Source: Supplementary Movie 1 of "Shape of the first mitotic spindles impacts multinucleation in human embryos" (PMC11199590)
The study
The authors film living, donated human two-pronuclear stage zygotes (frozen on day 1, then thawed) by confocal microscopy, using chemical dyes instead of injected DNA or mRNA, and study the spindle, chromosomes and nuclei around the first mitosis.

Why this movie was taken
It is a representative example of the live-imaging method. The embryo is stained with SPY505-DNA (DNA) and SPY650-Tubulin (microtubules). No colour key is printed; green appears to be DNA and magenta tubulin. The paper says that cytoplasmic granules also take up the dyes, and that the sperm tail can be seen in the tubulin channel. It is a single merged panel, a 3D view made in Imaris from stacks of 60 optical sections 1.25 µm apart; the tilted coloured area with black corners appears to be the edge of the imaged volume, and the viewing angle may change. Stacks were taken every 10–20 min; the exact interval for this movie is not given. No clock or scale bar is visible in the frames seen.

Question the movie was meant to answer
How do the DNA and microtubules of a human zygote behave during the first mitosis when followed with these dyes?

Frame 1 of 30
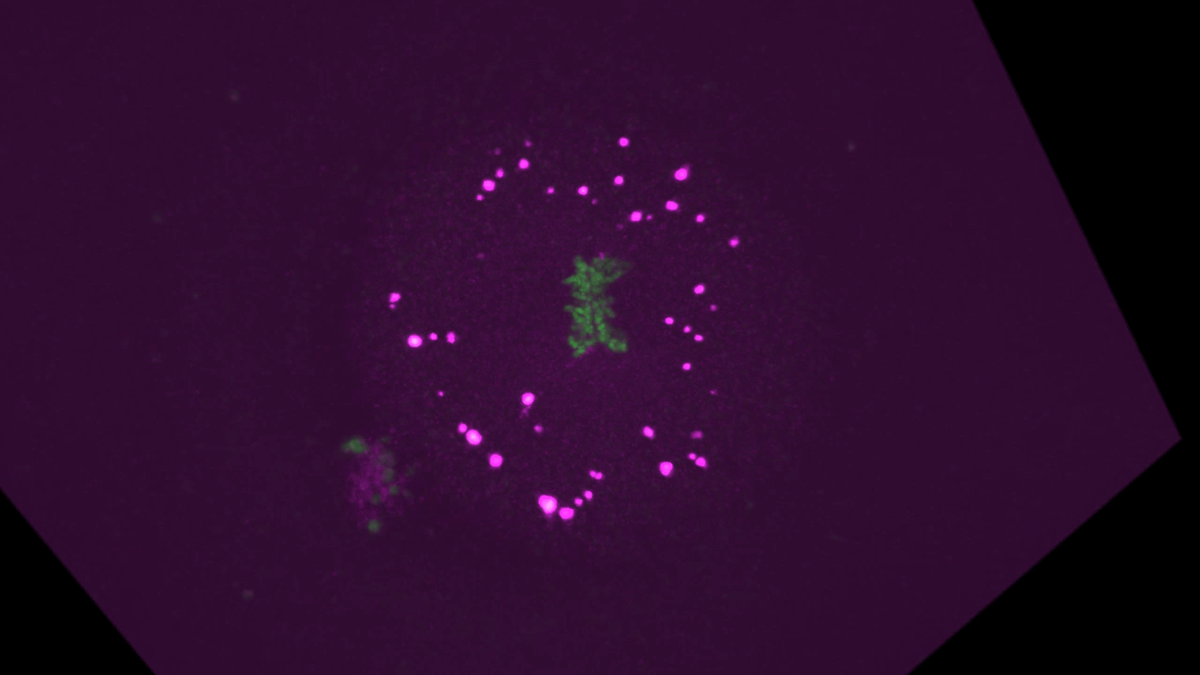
This is a human zygote, one large cell carrying two parental genomes that arrive in separate pronuclei. In human zygotes generally, the sperm brings the centrioles, the pronuclei meet near the cell centre, their envelopes break down, and microtubules gather both chromosome sets onto a spindle that must share them between two daughter cells. This division is known to be error-prone and slow. The dyes let the authors follow DNA and tubulin without injecting anything, to see how chromosomes, spindle and new nuclei behave.

The zygote is entering mitosis: its chromosomes are condensed into separate threads and form two sheets lying back to back, with arms splayed at both ends. This fits late prophase or very early prometaphase, the sheets probably being the parental sets along the interface of their pronuclei; the envelopes are unstained, so their breakdown cannot be dated. No spindle body is visible. Faint tubulin haze and a small focus mark the ends of the interface, probably the future poles, and a short tubulin rod touches one of them. In human zygotes the sperm axoneme sits at an aster beside the male pronucleus and later at one spindle pole [PMC5992222], so the rod may be part of the sperm tail; a second short filament lies beside a granule farther out. The brightest tubulin-channel spots are dye-loaded cytoplasmic granules, mostly peripheral. The DNA and tubulin signal beside the zygote is probably polar body material, whose DNA is in several clumps.

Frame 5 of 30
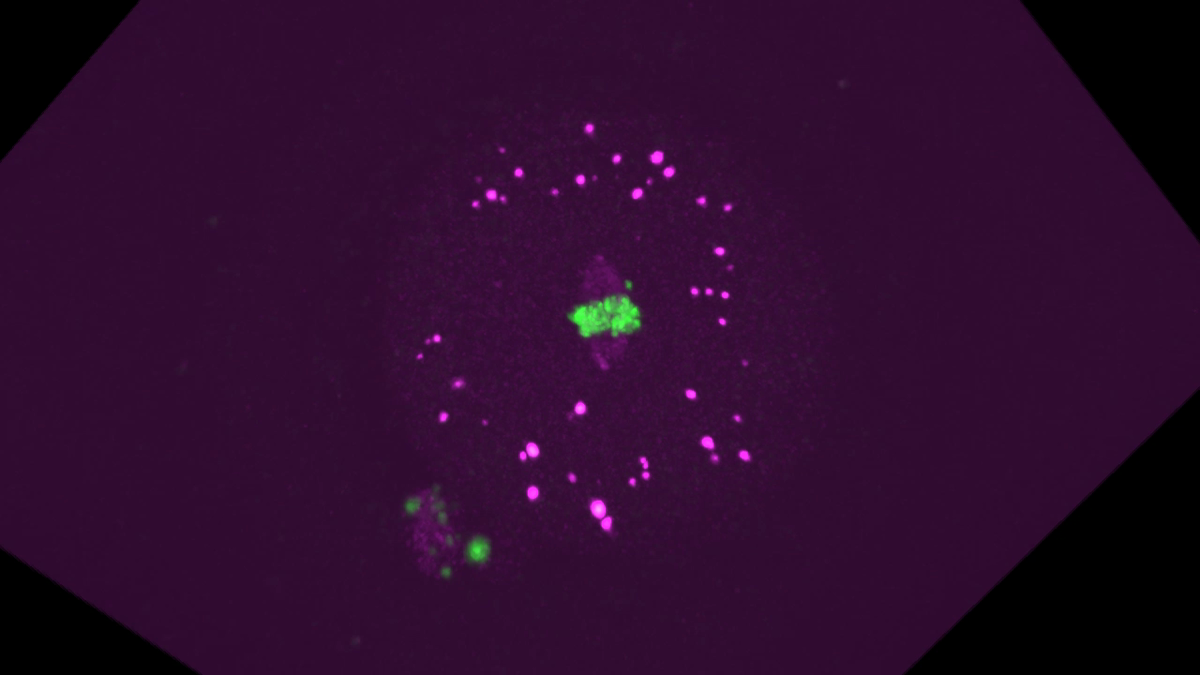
The zygote has brought two separate chromosome groups, most likely the parental genomes, together on one bipolar spindle. The back-to-back sheets first opened into a V, then contracted quickly into two compact clusters side by side across the spindle equator, and these have now met as one plate. This is congression, not anaphase, because the gap between the clusters ran across the spindle axis and then closed. Tubulin now forms faint cones tapering to a pole on each side of the plate; the cones first appeared in the same step as the contraction. One small DNA body stays just off the plate, probably a chromosome that has not yet congressed.

The two poles arose in line with the foci that marked the ends of the old interface, so probably the centrosomes were in place before the spindle filled in. The tubulin rod still lies at one of these poles, as expected of a sperm tail attached to a centriole. Envelope breakdown, which is unstained, probably preceded the abrupt contraction. Compaction can explain the brighter chromosomes, but the polar body clumps brighten by about a quarter too, so dye loading may contribute. A second compact DNA body also comes into view beside them, perhaps from the other polar body.

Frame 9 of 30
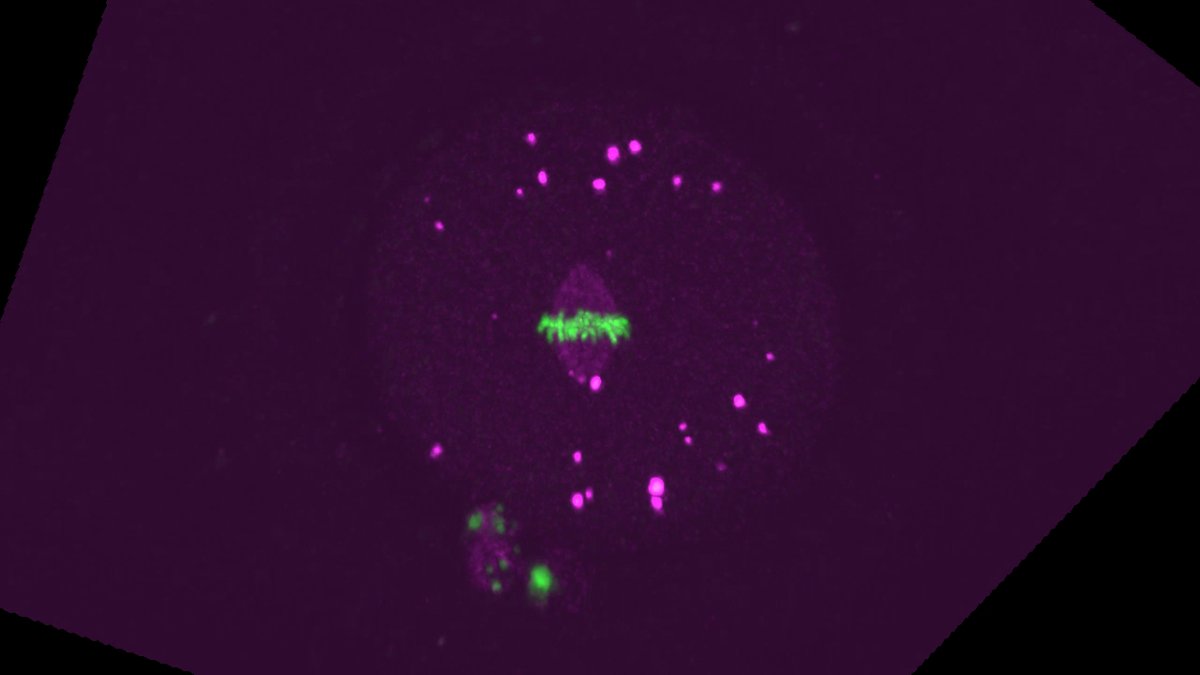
The zygote has finished congression and is holding at metaphase, with both parental genomes probably merged into one plate that no longer shows two clusters. The last stragglers were gathered first. For one stack, at least two DNA bodies lay on one half-spindle, the brighter close to its pole; by the next stack none was detached and only a small projection remained on that side of the plate. This fits poleward capture by dynein followed by kinesin-driven transport to the equator, although the motors are not visible here.

The plate then became thinner and broader while the spindle filled into a wider, slightly longer diamond with tapered poles. Tubulin over the half-spindles rose by about a quarter above the cytoplasm, so microtubule recruitment and chromosome alignment probably both contribute, with some effect from the changing view. No gap has opened, so anaphase has not begun; the spindle checkpoint may still be active. One granule seemed to approach a pole, but it slid steadily past from one side to the other, as a granule at another depth would in a turning view, so this is not evidence of transport. Many other granules vanished together, more likely a change in displayed volume than real loss.

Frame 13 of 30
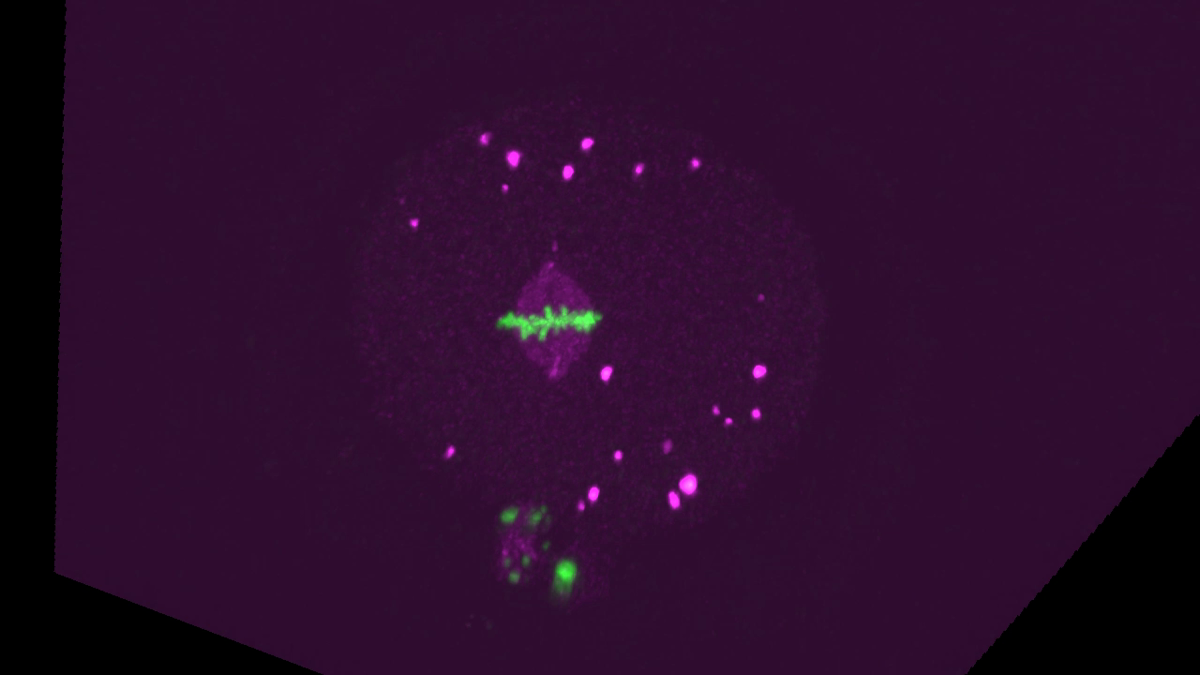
The zygote is still holding at metaphase: its chromosomes stay in one plate midway between the poles, and no sister groups have separated. If each frame is a new stack, this hold adds about 40–80 minutes, long enough for the checkpoint to be waiting on a few imperfect attachments, although a slow exit after it is satisfied would look the same. The plate has narrowed into a thinner line with short projections toward both poles, probably chromosome arms trailing from aligned centromeres. No chromosome has visibly left it.

The spindle keeps nearly the same length but becomes broader, and tubulin over its two halves brightens by about a third relative to the cytoplasm. Continued microtubule recruitment is therefore likely, although the rotating view could account for part of the width. Tubulin shows small foci at the tapered poles. The short streak inside one pole is probably not spindle fibre: a similar rod lay at this pole before the spindle formed, as a sperm tail attached to the sperm centriole would.

The granule that had passed near this pole now lies well to its side, continuing the same steady sideways drift, which fits a turning view better than movement along microtubules.

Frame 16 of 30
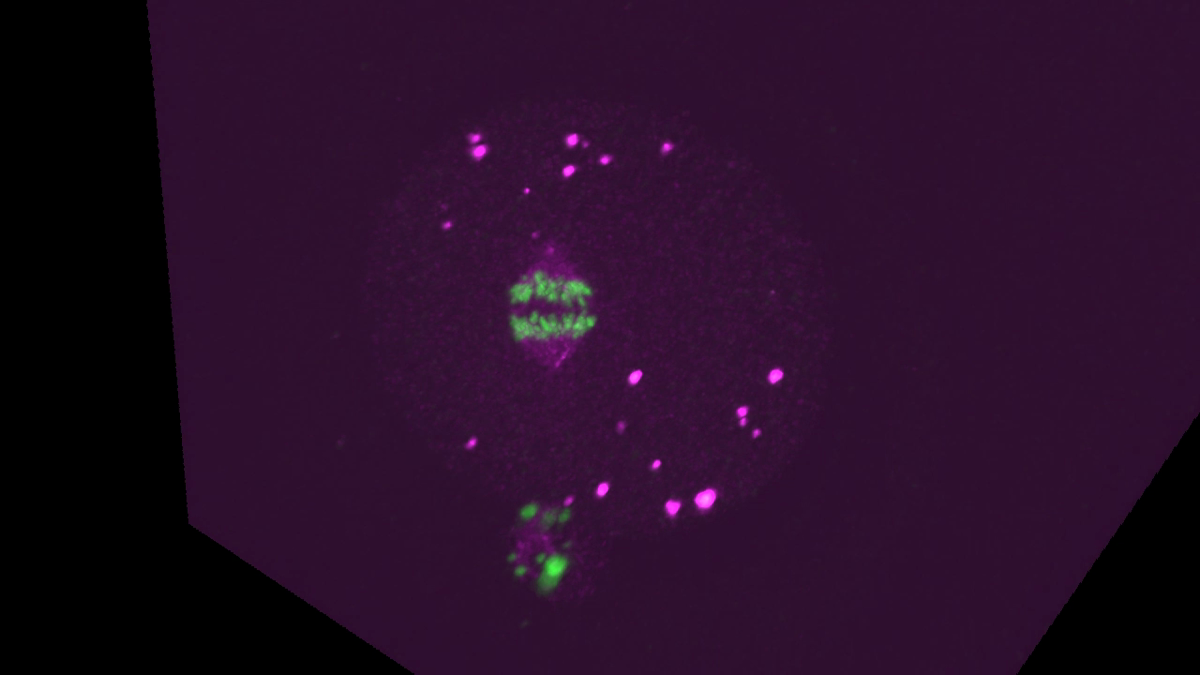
The zygote has entered anaphase: its sister chromatids have separated into two parallel sets, each now closer to its own pole. The abrupt split implies that the checkpoint is satisfied. From other cells, APC/C would then trigger securin destruction, freeing separase to cut cohesin, though none of this is labelled here. Unlike the earlier gap between the parental clusters, this gap opens along the spindle axis, and each set should carry copies of both genomes.

The chromosomes have moved nearly a third of the way from the equator to the poles, while the distance between the poles has hardly changed, so this early separation is probably mostly anaphase A, with kinetochore microtubules shortening. Each set is dimmer than the plate, partly as expected from holding half its DNA. No whole chromosome is clearly left midway, though fine DNA wisps crossing the gap near its edge could be trailing arms. No cleavage furrow is visible.

Only two separate stacks seem to underlie this stretch, an intact plate and then the separated sets, each shown again from a slightly turned view. The split therefore falls between successive stacks, probably 10–20 minutes apart.

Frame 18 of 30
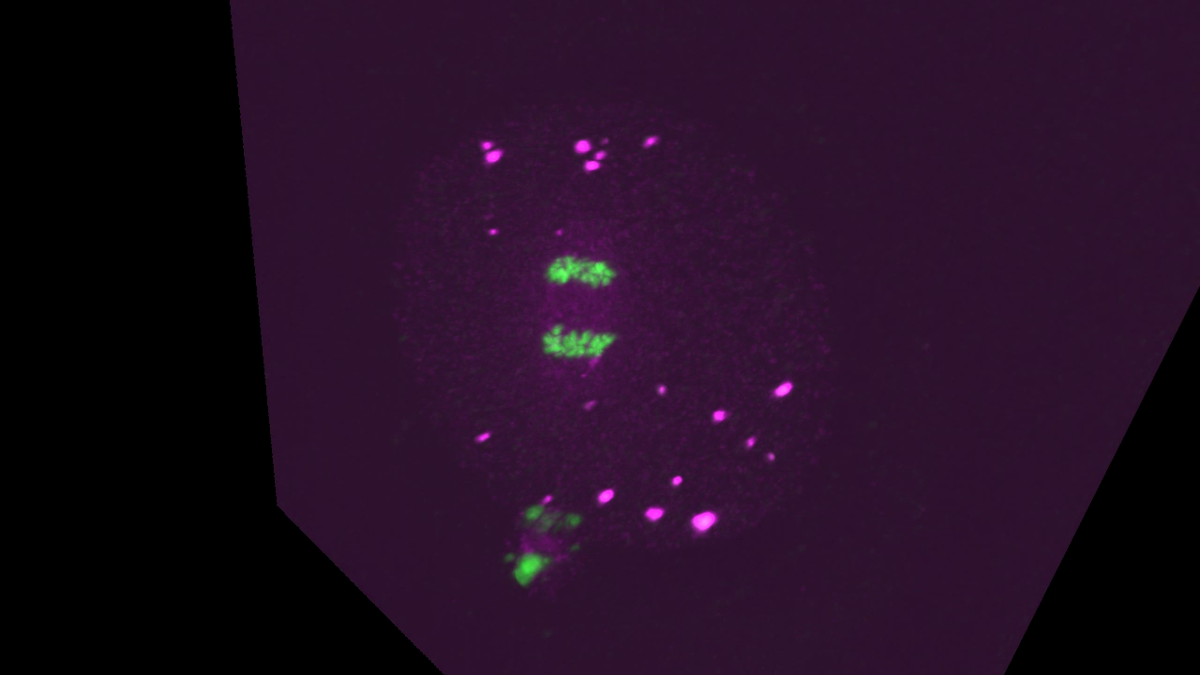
The zygote has carried its sister chromatid sets much farther apart, roughly doubling the distance between them, so segregation is well into anaphase. All of this movement came in one step, and the next view only turns the same arrangement. Each set has covered about 60% of the distance from the equator to where its metaphase pole had been. The tubulin rod at one pole gives a rough marker: the gap between its outer end and the nearer set shrank by about a quarter, while that end also moved slightly outward. Kinetochore-microtubule shortening (anaphase A) and the start of spindle elongation (anaphase B) therefore probably both contribute, although one marker in a turning projection cannot give exact shares.

The polar tubulin cones have faded while a weak tubulin haze fills the gap. This fits shrinking kinetochore fibres and an emerging central spindle, which in other cells helps position the furrow through centralspindlin and RhoA. The rod outlasts the cones around it, as a stable sperm axoneme would. No furrow is visible yet.

The wisps at the gap edges are gone and no DNA remains midway, so they were probably trailing arms, although a very small fragment could be missed. Both sets are narrower and still ragged, suggesting chromosomes gathering toward the poles before nuclei form.

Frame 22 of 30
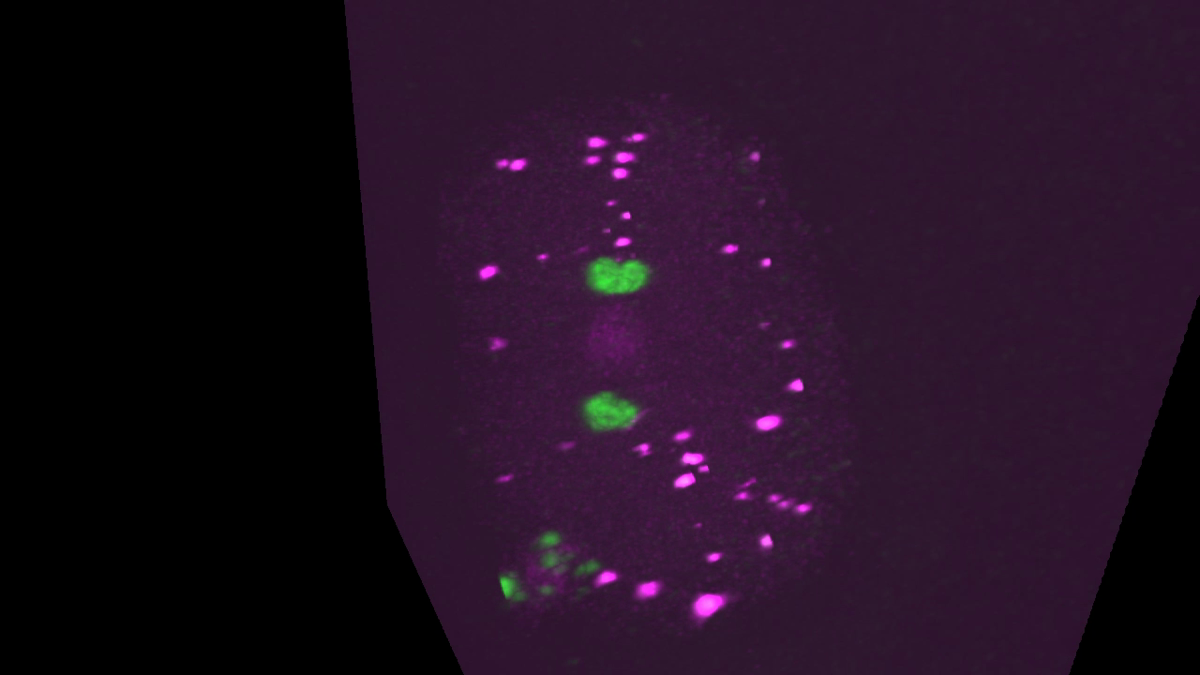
The zygote has gone from anaphase into telophase, with its two chromosome sets driven nearly twice as far apart and starting to form daughter nuclei. The sets now lie beyond where the metaphase poles had been. Until the sets began to swell, the tubulin rod moved outward with its set at a nearly constant gap. This points to anaphase B as the main movement, in which sliding antiparallel microtubules and cortical dynein probably lengthen the spindle. The cell also looks longer along that axis, but a changing view cannot easily account for so large a separation.

The sets first packed into bright, smooth-edged bars, then thickened and rounded. This order fits chromosome clustering followed by envelope assembly and early decondensation, though no envelope is labelled. One set is notched on its pole-facing side, perhaps where it curves around the centrosome.

Tubulin between the sets has gathered into a rounded central-spindle patch, yet no furrow indents the cell. The rod now hugs the other set while polar tubulin has faded, as expected of a sperm tail held near that set's centrosome. Many granules came back into view together while one bright DNA body beside the zygote dropped out, more likely a change in displayed volume than a cellular event.

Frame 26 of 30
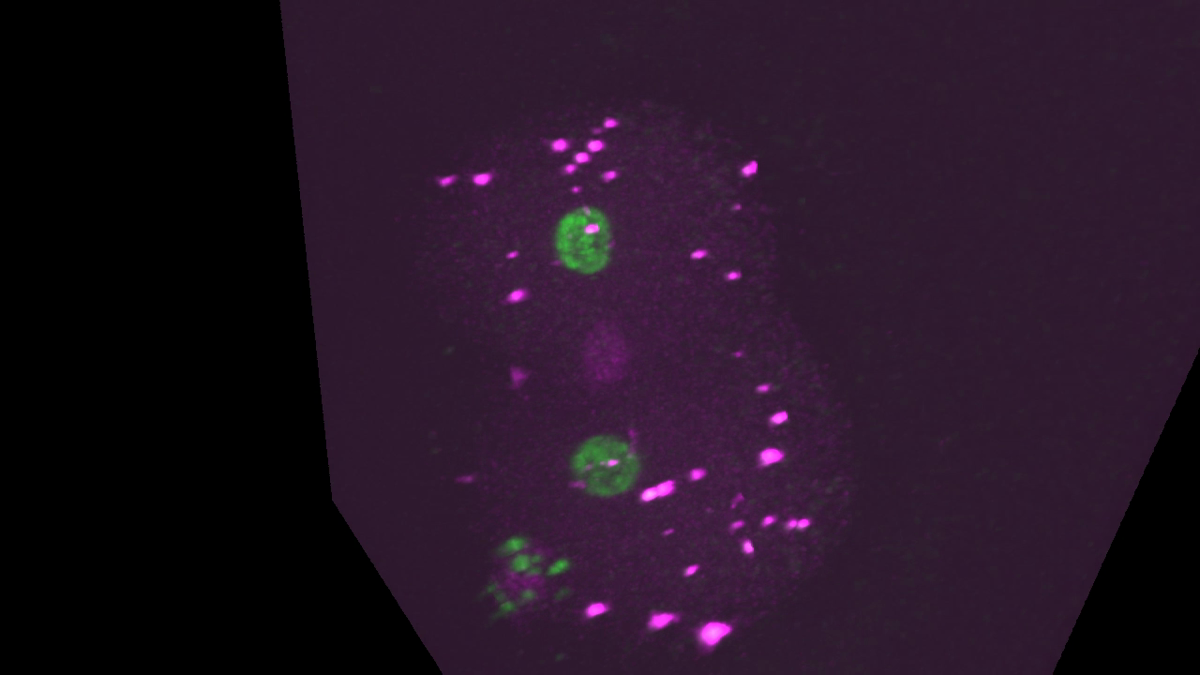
The zygote is rebuilding an interphase nucleus around each chromosome set and carrying the two toward the centres of the future daughter cells. Each compact mass has swollen into a rounded nucleus of roughly twice the projected area, with dimmer, reticulate DNA and dark gaps. This fits chromatin decondensing inside a sealed envelope that imports protein; some gaps may be nucleolar precursors. The notch in one set persisted during early swelling, then was no longer visible. No clear micronucleus appears.

The nuclei moved about two-thirds farther apart while the cell lengthened only slightly, so they probably travelled through the cytoplasm, perhaps pulled by dynein on astral microtubules. The central-spindle tubulin stayed midway and became narrower and taller. One flank of the cell now dips inward beside it, suggesting early cleavage, although furrowing on the opposite flank is unclear and rotation may contribute.

The tubulin streak stayed beside its moving nucleus, consistent with a sperm tail attached near the centrosome. Granules seemingly inside nuclei probably overlie them.

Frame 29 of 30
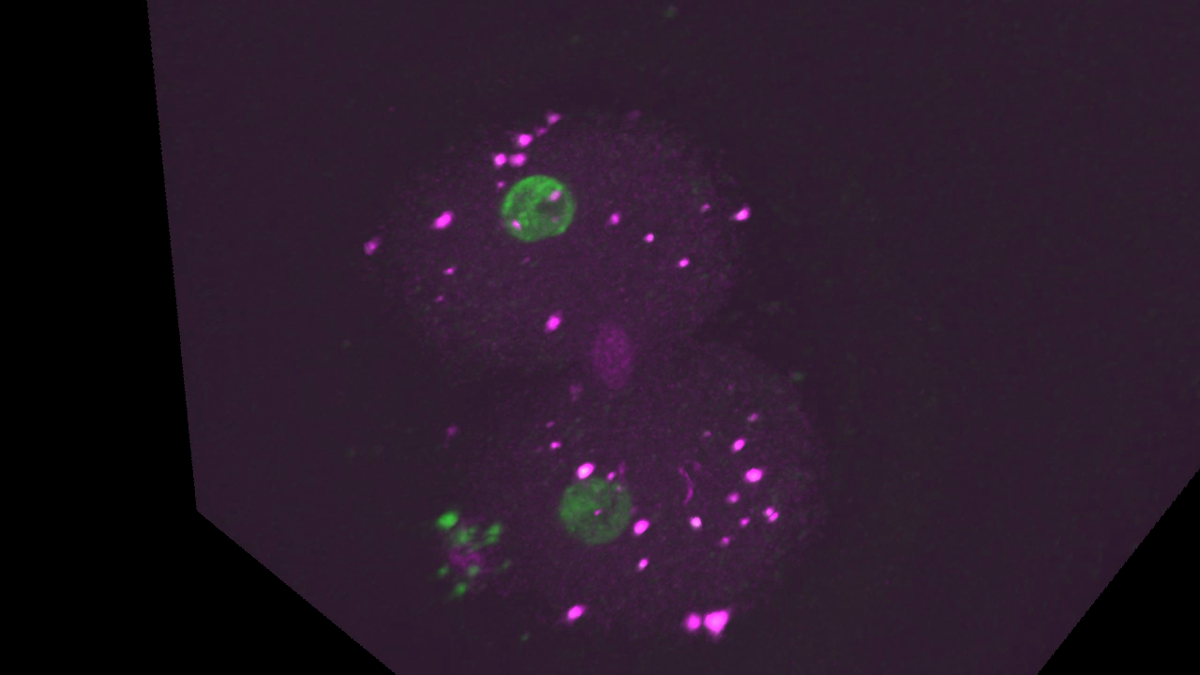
The zygote is now cleaving into two blastomeres, each with one nucleus. The furrow I saw on one flank has deepened steadily, and the opposite flank now dips in too, so rotation alone no longer explains it. An actomyosin ring, unlabelled here, probably drives this. The central-spindle tubulin sits in the neck between the cells, sharper-edged and elongated along the division axis, as expected of antiparallel microtubules that the furrow will gather into a midbody. In mouse embryos such bridges can persist into interphase; whether this one is fully closed cannot be seen.

The nuclei have moved about a third farther apart, again with little lengthening of the embryo. One has enlarged, with DNA concentrated at its rim around a dark gap, probably a nucleolar precursor; the other is dimmer and more even, perhaps from decondensation or depth. No micronucleus is evident.

The tubulin rod can still be made out, faintly, beside the latter nucleus. A thin, curved filament in the same blastomere, dimly visible since the nuclei began to form, now shows clearly some distance away. The rod was at one pole before the spindle formed and has outlasted it, so it is unlikely to be residual spindle microtubules. Both may be stretches of one sperm tail, though no continuous link is visible.

